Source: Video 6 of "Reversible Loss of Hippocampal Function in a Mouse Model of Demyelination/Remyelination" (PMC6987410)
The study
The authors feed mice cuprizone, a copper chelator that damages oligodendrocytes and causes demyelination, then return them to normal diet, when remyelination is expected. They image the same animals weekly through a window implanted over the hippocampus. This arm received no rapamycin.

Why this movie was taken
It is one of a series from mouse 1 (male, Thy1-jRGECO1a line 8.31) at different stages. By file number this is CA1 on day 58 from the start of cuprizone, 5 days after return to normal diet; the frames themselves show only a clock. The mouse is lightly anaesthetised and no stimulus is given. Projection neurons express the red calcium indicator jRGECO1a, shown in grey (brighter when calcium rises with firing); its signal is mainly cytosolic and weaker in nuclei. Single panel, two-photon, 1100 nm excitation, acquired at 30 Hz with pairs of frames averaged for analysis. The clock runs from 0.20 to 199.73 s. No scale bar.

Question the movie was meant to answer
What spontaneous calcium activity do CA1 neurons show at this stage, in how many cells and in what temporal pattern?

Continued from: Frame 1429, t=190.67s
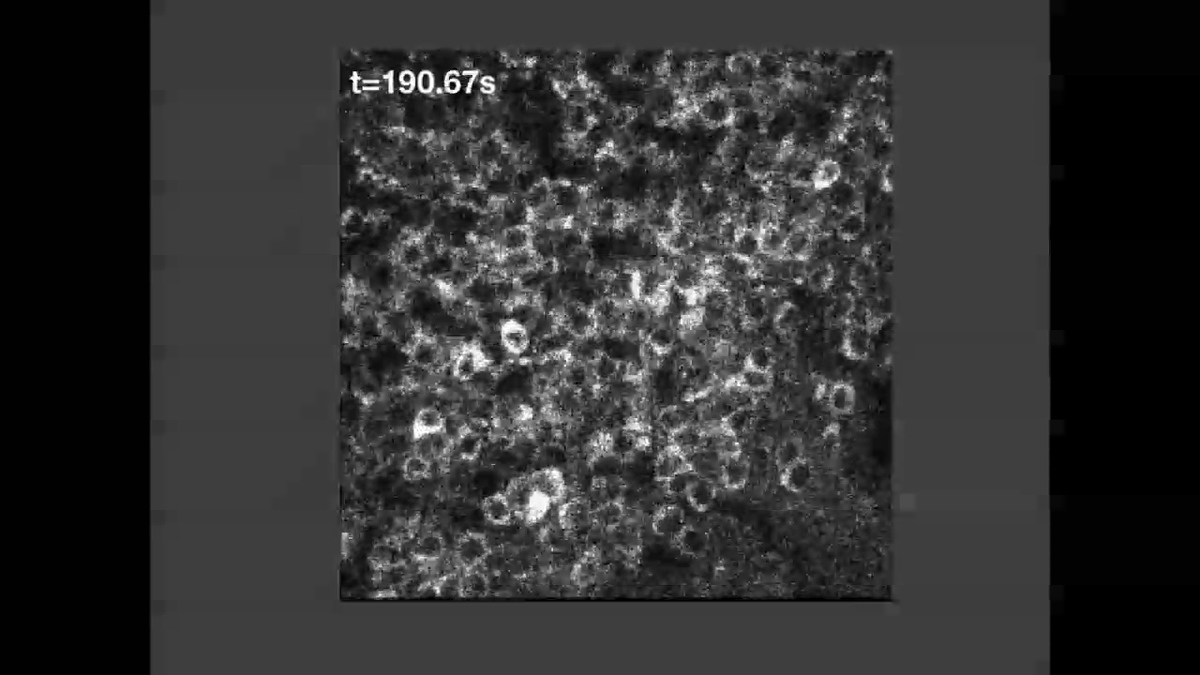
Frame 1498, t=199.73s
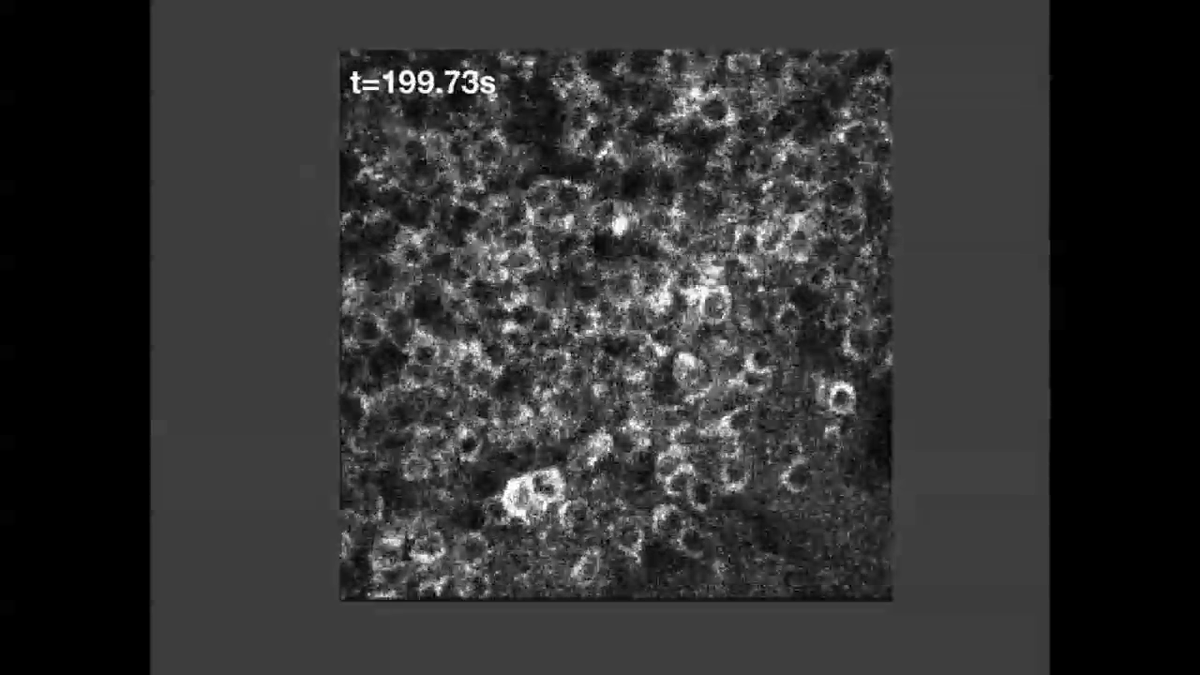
CA1 ends the recording as it spent most of it, with brief bursts passing among small, changing sets of neurons. The left-hand neurons bright at 190.67 s have faded by 192.27 s, when a ring-shaped cell in the lower layer is active instead, and the layer is nearly quiet at 193.87 s. At 196.67 s three neighbouring cells at lower right and one at upper left are bright, but by 198.27 s they have faded and a right-hand neuron and a lower-left one dominate. The lower-right trio may share local input. About ten cells are active at 197.5–199 s, more than usual, but without an abrupt joint start.

In the cluster below centre, the inner neuron bright at 190.67 s dims, flares again at 195.07 s and is low by 196.67 s, so it fired separate bursts. By 199.73 s the left cluster neuron is strongly active; its right-hand partner also looks bright but is close to its usual high resting level, so this is one cell firing beside a permanently bright neighbour.

Overall, CA1 shows sparse firing with irregular multi-cell episodes. Without pre-cuprizone or control recordings, this movie alone cannot say whether that reflects myelin loss or repair.

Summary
CA1 pyramidal neurons integrate excitation from CA3 and entorhinal cortex under local inhibition. When a cell fires a burst, calcium enters its soma, jRGECO1a brightens, and the signal falls as calcium is cleared; here an abrupt transient typically falls to a third of its peak in 0.8 s. Over 200 s most somata stay low while small, changing sets fire unprompted: a median of five clearly active at once, usually one to eleven, out of some 330 distinguishable sites, nearly all of which fire at some point. Two other patterns stand out. From about 47.3 to 54.5 s activity roughly doubles across the layer, to about eleven cells at a time, and this is sustained by rapid turnover, not by a fixed group. And about fifteen scattered cells are active at 15.67, 114.60 and 138.60 s, nearly all having risen within 0.4 s; sixteen at 158.6 s and eleven at 104.13 s start almost as abruptly. Each of these gatherings breaks up within about one to two seconds, with unequal decays. No field-wide discharge or travelling wave was seen.

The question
The movie answers this largely. Spontaneous activity is sparse, spread over most cells, and irregular: the cells that fire more than momentarily show a median of about five bursts in 200 s. Co-activity varies more than it does when each cell's activity is shifted independently in time, even with the 47–54 s spell left out, so the coordination exceeds chance overall. This excess is modest, and most individual peaks, including the six or seven cells at 44.47 s and about nine at 88.93 s, are within the range of chance. Exact rates and synchrony finer than 0.4 s remain unmeasured, and the counts depend on the threshold for calling a cell active.

The movie alone cannot say whether the pattern is abnormal. Counted the same way, the same mouse's CA1 movie at day 53 has far fewer active sites (mean about 2 against 14 here), while Supplementary Video 1, presumably its pre-cuprizone CA1 recording, has about 12. Measured relative to resting brightness the means are about 2 (day 53), 7 (here) and 12. This suggests that activity was low at the end of cuprizone and had substantially returned within days of stopping it, but these are single recordings with different brightness, and myelin was not imaged.

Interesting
The seven-second spell at 47–54 s. Cells turn over as fast as usual while twice as many take part, so excitability probably rose across the layer without synchronising it. A brief lightening of anaesthesia, stronger entorhinal drive or weakened inhibition are guesses. Chronic cuprizone can cause hippocampal seizures and loss of parvalbumin interneurons (PMC13034454), but nothing here resembles a seizure discharge. Field-potential and breathing or pupil records would separate these.

Abrupt multi-cell starts. They could reflect CA3-driven population bursts, such as those that produce sharp waves in CA1 (PMC3704589); this is a guess. Anaesthetics reduce spiking and decorrelate CA1 (PMC8016109), so the sparse, fragmented firing between them may owe as much to anaesthesia as to myelin. Simultaneous field recording, then CA3 silencing, would test the first idea; awake imaging the second.

Touching neurons alternate and overlap. Cluster partners peak in turn at 50.07 and 50.47 s, overlap at 114.60–115.40 s, and one flares alone at 116.60 s. Immediate neighbours are weakly correlated and more distant cells hardly at all, but signal bleeding between packed somata could create this, so the cause is uncertain. One cluster neuron stays the brightest at rest throughout and also flares repeatedly: high expression or raised resting calcium probably sets its floor, with bursts on top. Volumetric imaging with neuropil correction would test both.

